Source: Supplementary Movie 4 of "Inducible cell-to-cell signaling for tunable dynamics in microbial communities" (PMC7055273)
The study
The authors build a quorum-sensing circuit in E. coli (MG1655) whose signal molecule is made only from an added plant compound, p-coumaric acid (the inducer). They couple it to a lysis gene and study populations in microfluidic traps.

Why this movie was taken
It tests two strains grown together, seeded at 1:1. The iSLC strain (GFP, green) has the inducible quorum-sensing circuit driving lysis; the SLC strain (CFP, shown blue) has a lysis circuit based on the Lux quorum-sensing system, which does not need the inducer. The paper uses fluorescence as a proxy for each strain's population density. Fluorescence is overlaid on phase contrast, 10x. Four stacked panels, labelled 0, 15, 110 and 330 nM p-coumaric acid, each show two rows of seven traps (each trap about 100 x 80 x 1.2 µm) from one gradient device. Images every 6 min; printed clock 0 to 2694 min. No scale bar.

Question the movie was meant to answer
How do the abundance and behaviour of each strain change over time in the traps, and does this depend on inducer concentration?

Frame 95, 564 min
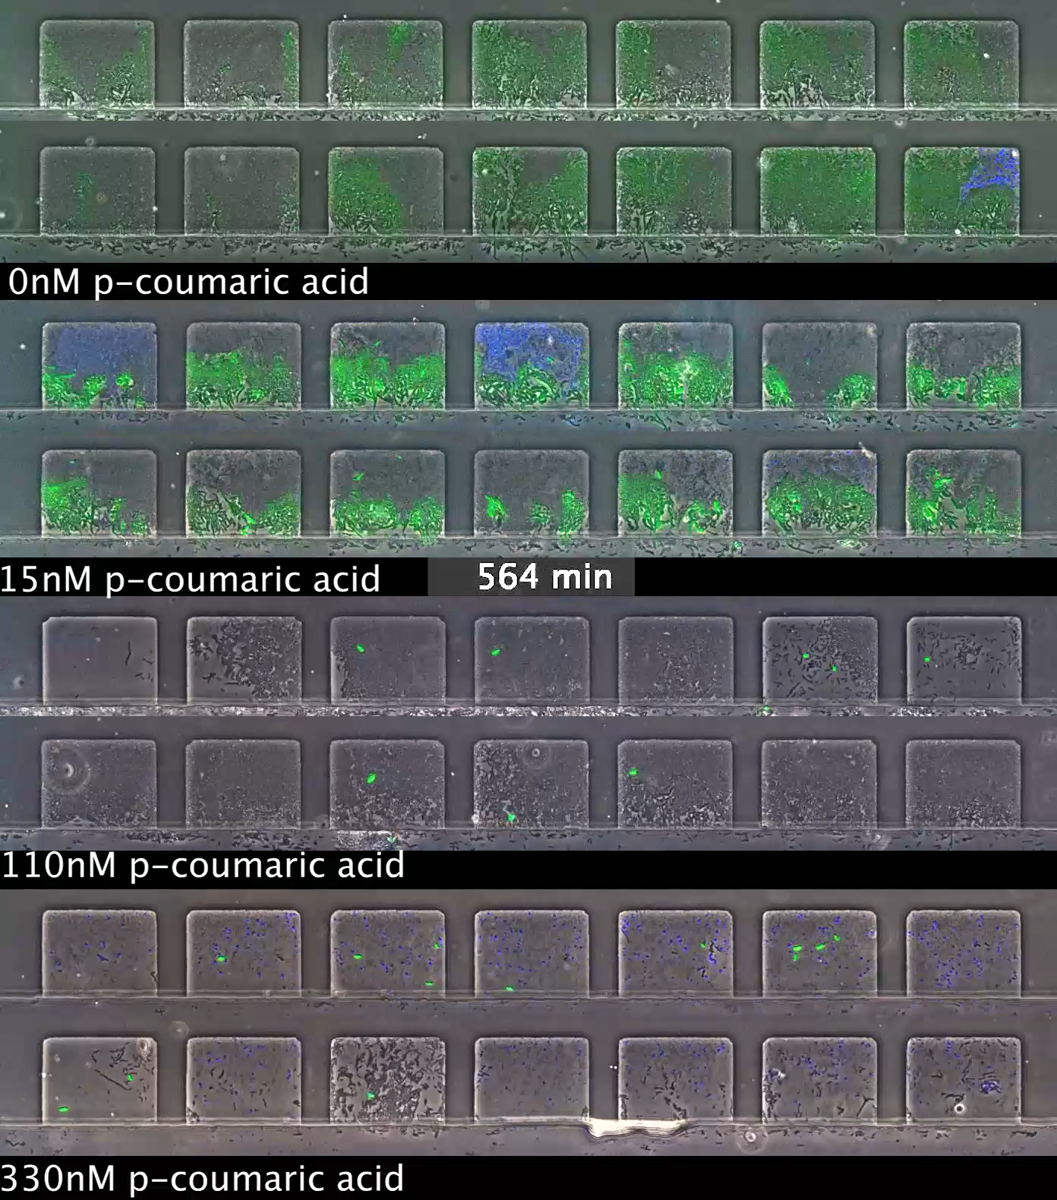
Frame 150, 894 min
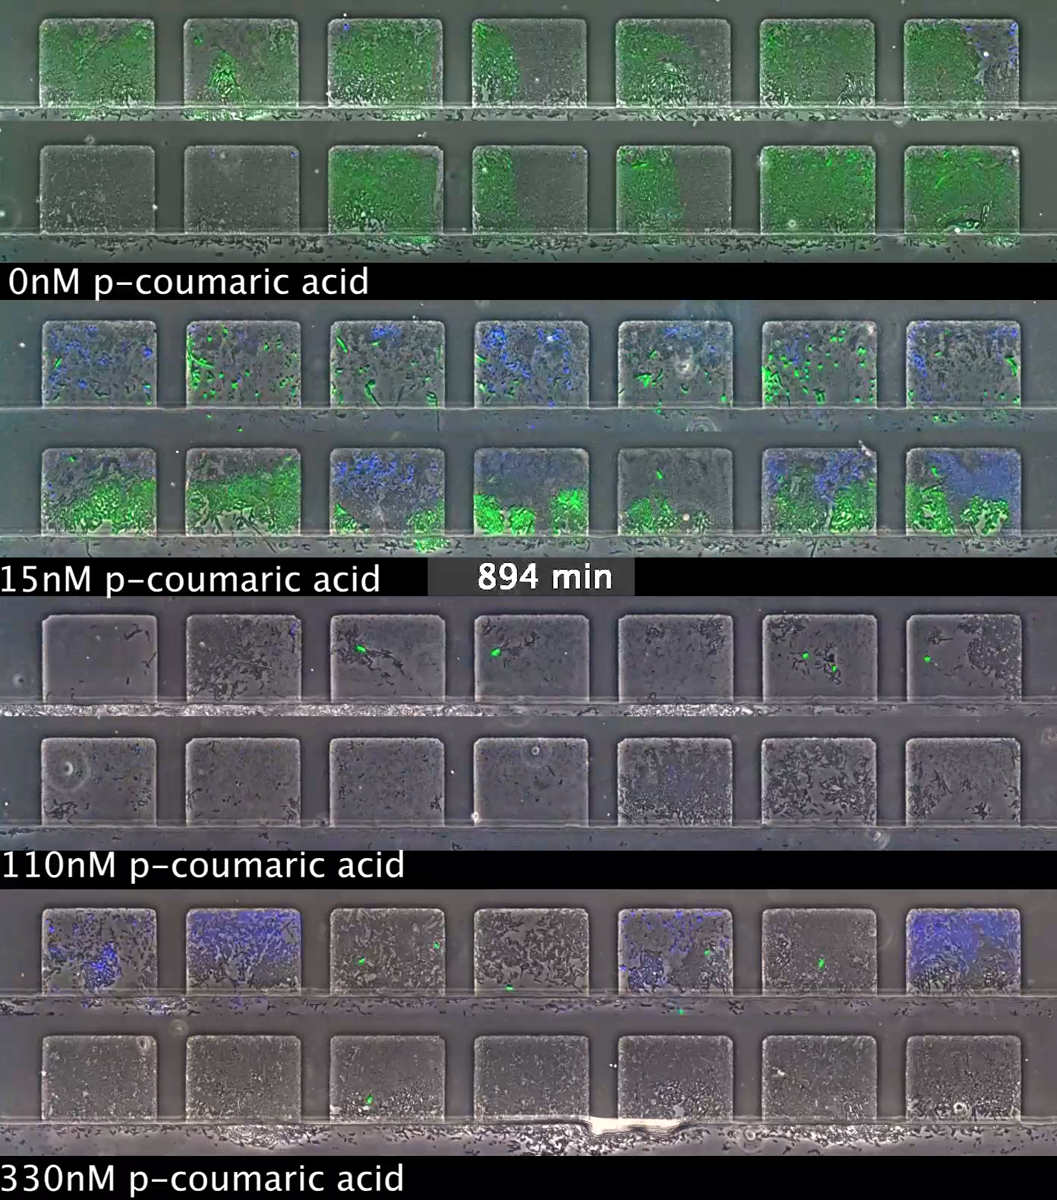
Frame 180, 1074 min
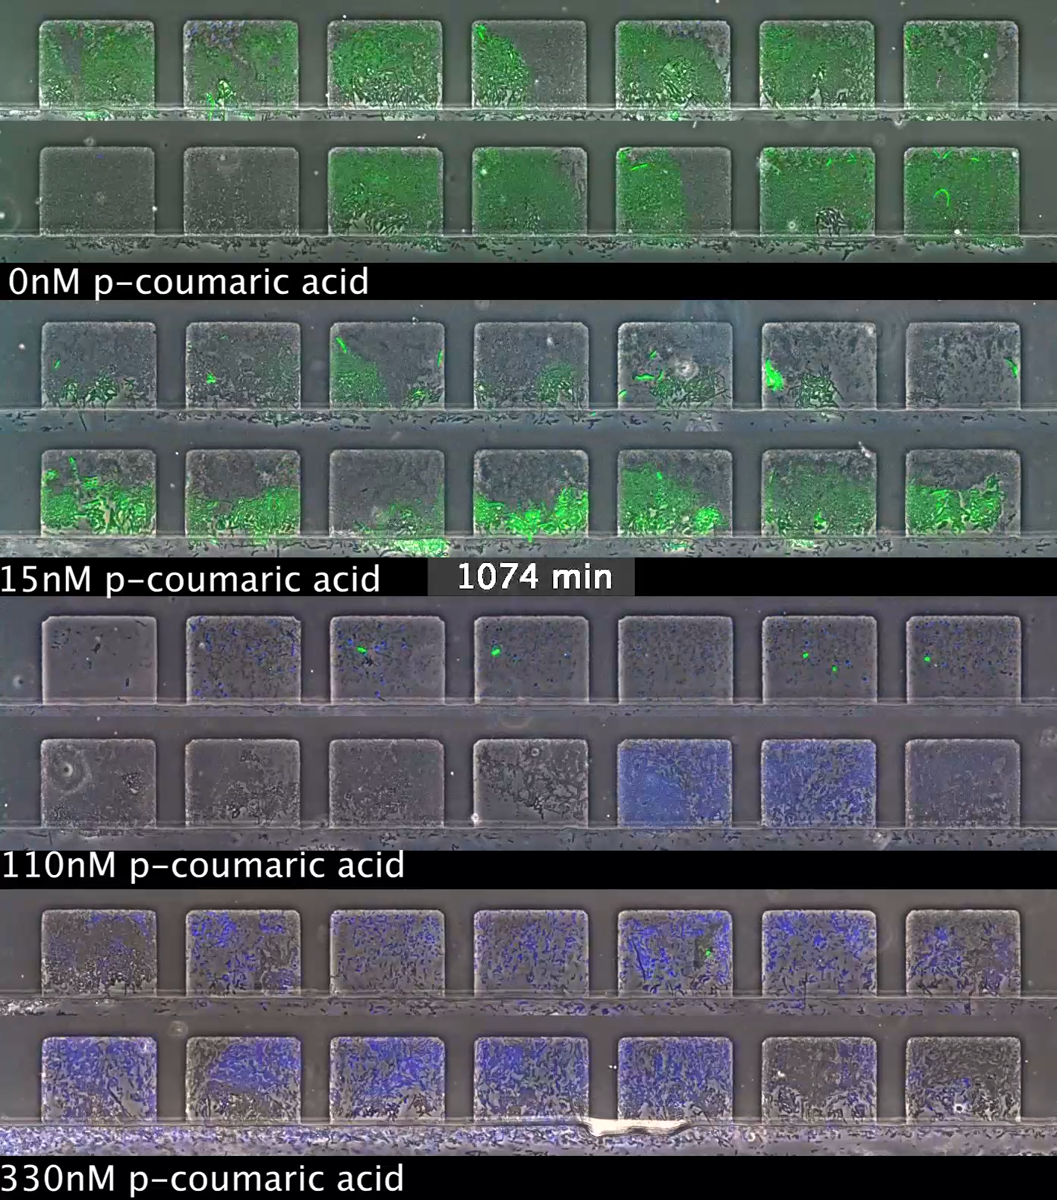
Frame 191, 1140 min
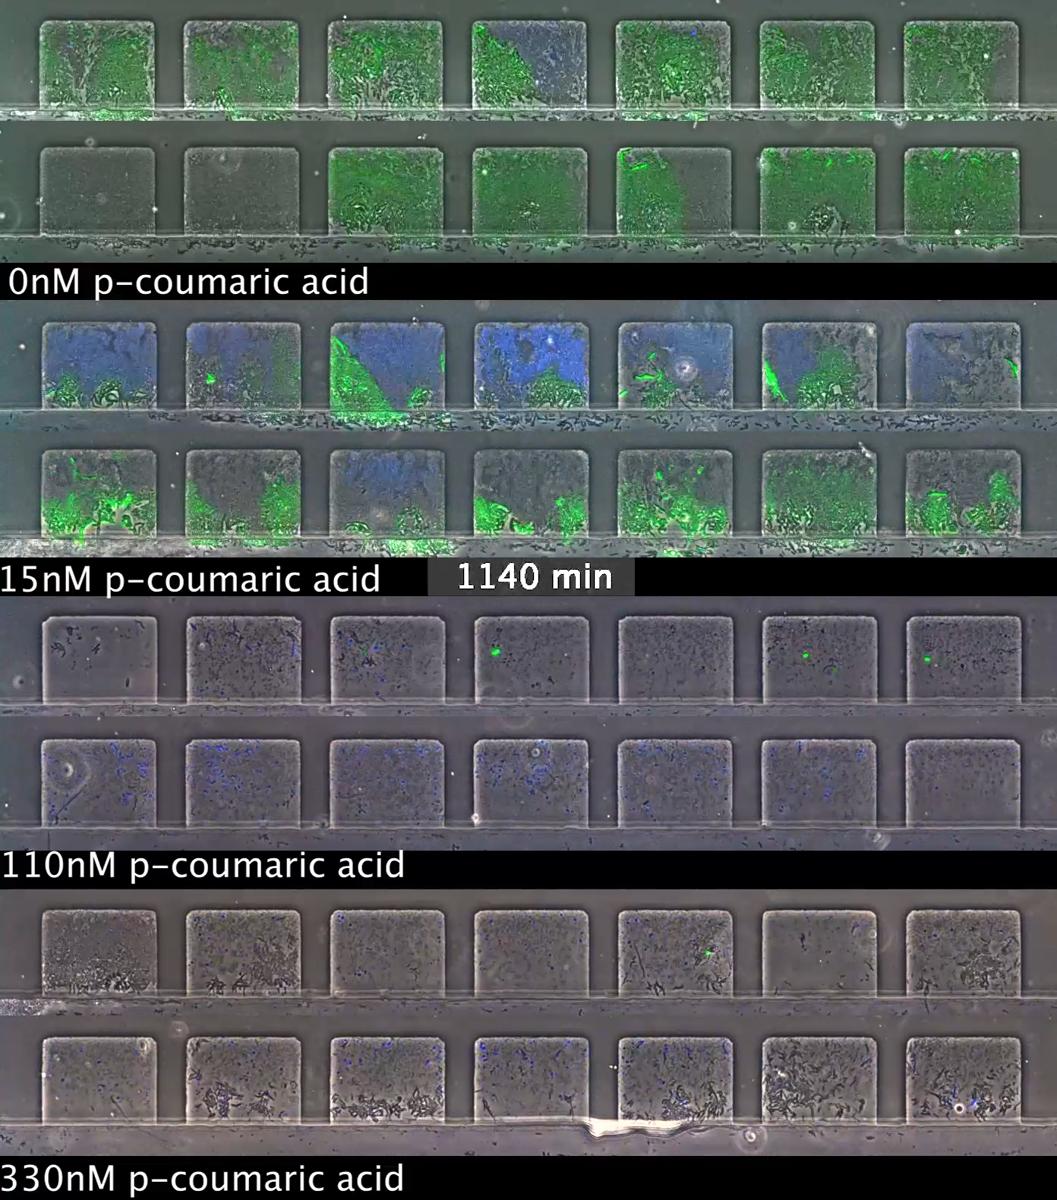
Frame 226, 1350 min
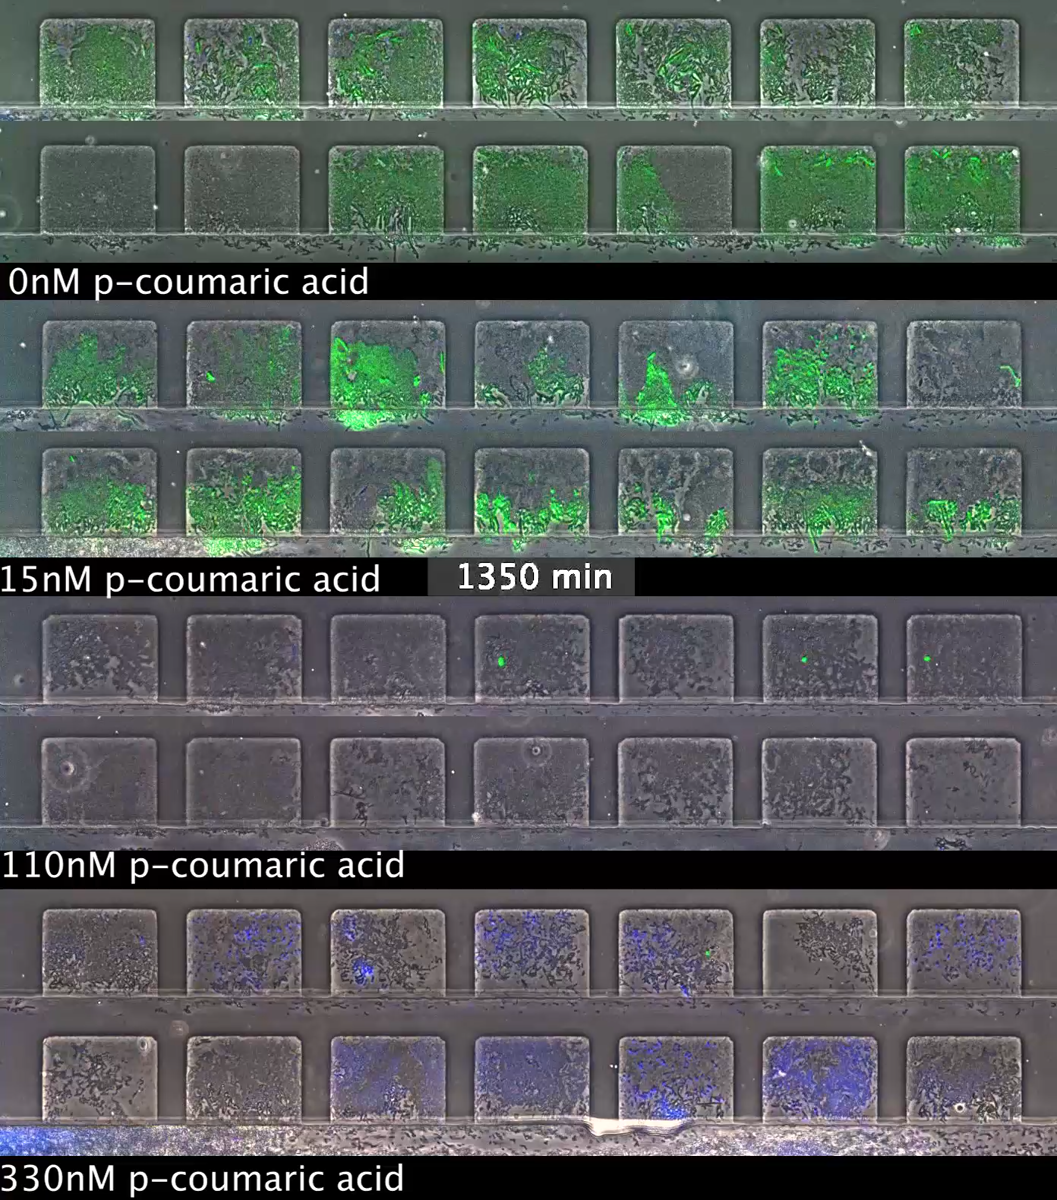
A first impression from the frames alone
Packed GFP-poor lawns stay silent for over 1000 min, then begin repeated CFP pulses. These two traps are dark and packed in sampled frames from about 306-564 min. No CFP pulse or clearing was noted until 1614 and 1650 min, after which both fire again around 1968 min. SLC elsewhere fires about every 300 min, and often from sparser traps, so local crowding alone does not explain the silence. Possible causes are inducer-free iSLC that lost GFP and was slowly replaced by SLC, SLC with a temporarily defective or plasmid-poor circuit, slow-growing packed cells, or little signal arriving at the row end. The switch from silent to cycling is not explained by the circuit as described.

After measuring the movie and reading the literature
Crowded lysis-strain traps stay silent, then fire
In 2 of 14 traps without inducer, packed self-lysing bacteria gave no trap-wide lysis pulse for about 27 hours (fully in possession for the last 12-17 of them), then lit up from the closed end and burst; why they waited is not known.

What is untested comes first. Signal level, flow and genotype cannot be read from this movie, and the one growth-related test did not show trap 1 slowing before it fired. The behaviour is seen; its cause is inferred.

In 2 of 14 traps without inducer, GFP-poor cells filled the trap by about 600 min (trap 2) and 750-900 min (trap 1). Neither gave a trap-wide CFP pulse until 1620 and 1656 min, and both fired again at 1962. Trap 2 then never fired again and trap 1 only in regrown patches, so 'begin cycling' is too strong.

The silent lawns were alive: their texture kept changing between frames and froze only after the 1962 event. They were SLC when they fired. Much of the deep half lit within 12-18 min with no founder patch, and after survivors refilled the traps 91-99% lit. In the iSLC-only movie 0 of 14 traps at 0 nM turned dark.

The first pulse left the mouth unlit in 12 of 13 profiled 0 nM traps, against 0 of 37 early pulses at 110 nM. Single CFP cells had come and gone without spreading. I infer lawns below threshold, leaking signal through the mouth, at about even odds. What tipped them is unknown.

Several measurements resist this. At 15 nM, 14 of 14 traps fired by 258 min from small back-of-trap SLC areas, and 62% of early pulses there also spared the mouth. A 0 nM trap only 11% GFP-poor fired at 558 min. Weakened SLC variants, or an effect of p-coumaric acid or its product in the other panels, remain open.

One more trap, lower trap 5, held a large silent GFP-poor area from about 750 to 1518 min. In 11 of 11 mixed traps GFP-poor area shrank by 300 min after the first pulse, so lysis may cost SLC its place; but it had already stopped growing or begun to shrink in 3 of 11, so slower growth may contribute.

Fig. 4b and Supplementary Fig. 6 plot the late pulses. The text does not mention them and says iSLC displaces SLC at 0 nM. That dilution raises the density needed for quorum sensing is known (PMC7500354). What remains is a real, unremarked example in two traps on one device.

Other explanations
1. SLC variants with weak or plasmid-poor circuits, later reverting or displaced from the channel (about 20%). For: long silence, single CFP cells, no measured growth change. Against: 2 of 2 lawns fire 36 min apart and the lawn itself lights. Needs sequencing.
2. Cross-talk or a direct effect: SLC fires sooner where p-coumaric acid or its product is present (about 15%). For: 14 of 14 traps at 15 nM fire by 258 min; first 0 nM pulses above 8% of trap area come at 558-1656 min. Against: systems described as orthogonal; SLC cycles at 110 and 330 nM with few iSLC left. The paper's p-coumaric acid and Lux test is captioned as iSLC, so does not settle it.
3. iSLC that lost GFP, later replaced by SLC (about 7%). Against: near-simultaneous lighting without a founder patch, 91-99% CFP after refill, 0 of 14 dark iSLC-only traps. Fast invisible replacement before 1614 cannot be strictly excluded.
4. Dead or non-growing lawn in the silence (about 3%). Against: checks.
5. Pulses hidden by display threshold (about 5%). Against: pulses elsewhere in the panel are clear and no clearing was seen in the texture trace or sampled frames.

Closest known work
PMC7500354 (opened, passages), nearest: a model in which flow dilutes signal, so that higher density or production is needed for quorum-sensing induction. Same principle; no lysis, no side traps, no late switch.
PMC7055273 (opened; source): plots the same traps without discussing them.
PMC6478669 (abstract only): cross-talk among engineered HSL systems; bears on rival 2.
PMC10183009 (abstract only): population oscillator outside microfluidics.
What is left as new: an unremarked example, 2 traps on one device, of packed live lysis-oscillator lawns silent for 750-1000 min and then firing from the closed end. The original lysis-circuit and quorum-clock papers could not be read here (ids tried in checks not in the open collection), so prior mention there is not excluded.

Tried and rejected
Slowing growth as the trigger: not supported in trap 1 after static texture was removed; the earlier uncorrected rise is not used as evidence for it. Flat texture makes this correlation noisy. Growth rate by stretching frames: pulled to zero by static texture. SLC area as predictor of first firing: fails (11% at 558 min, 100% at 1620 min). Step-like blue drifts near 900 and 1380 min look like compression steps. Channel texture: no clear change at 1600 min. Flow not measured. The late 0 nM mouth/back ratio in a check rests on 4 pulses, 2 of them local patches, and is not used. The small pulse at 180 min in lower trap 6 was not depth-profiled.

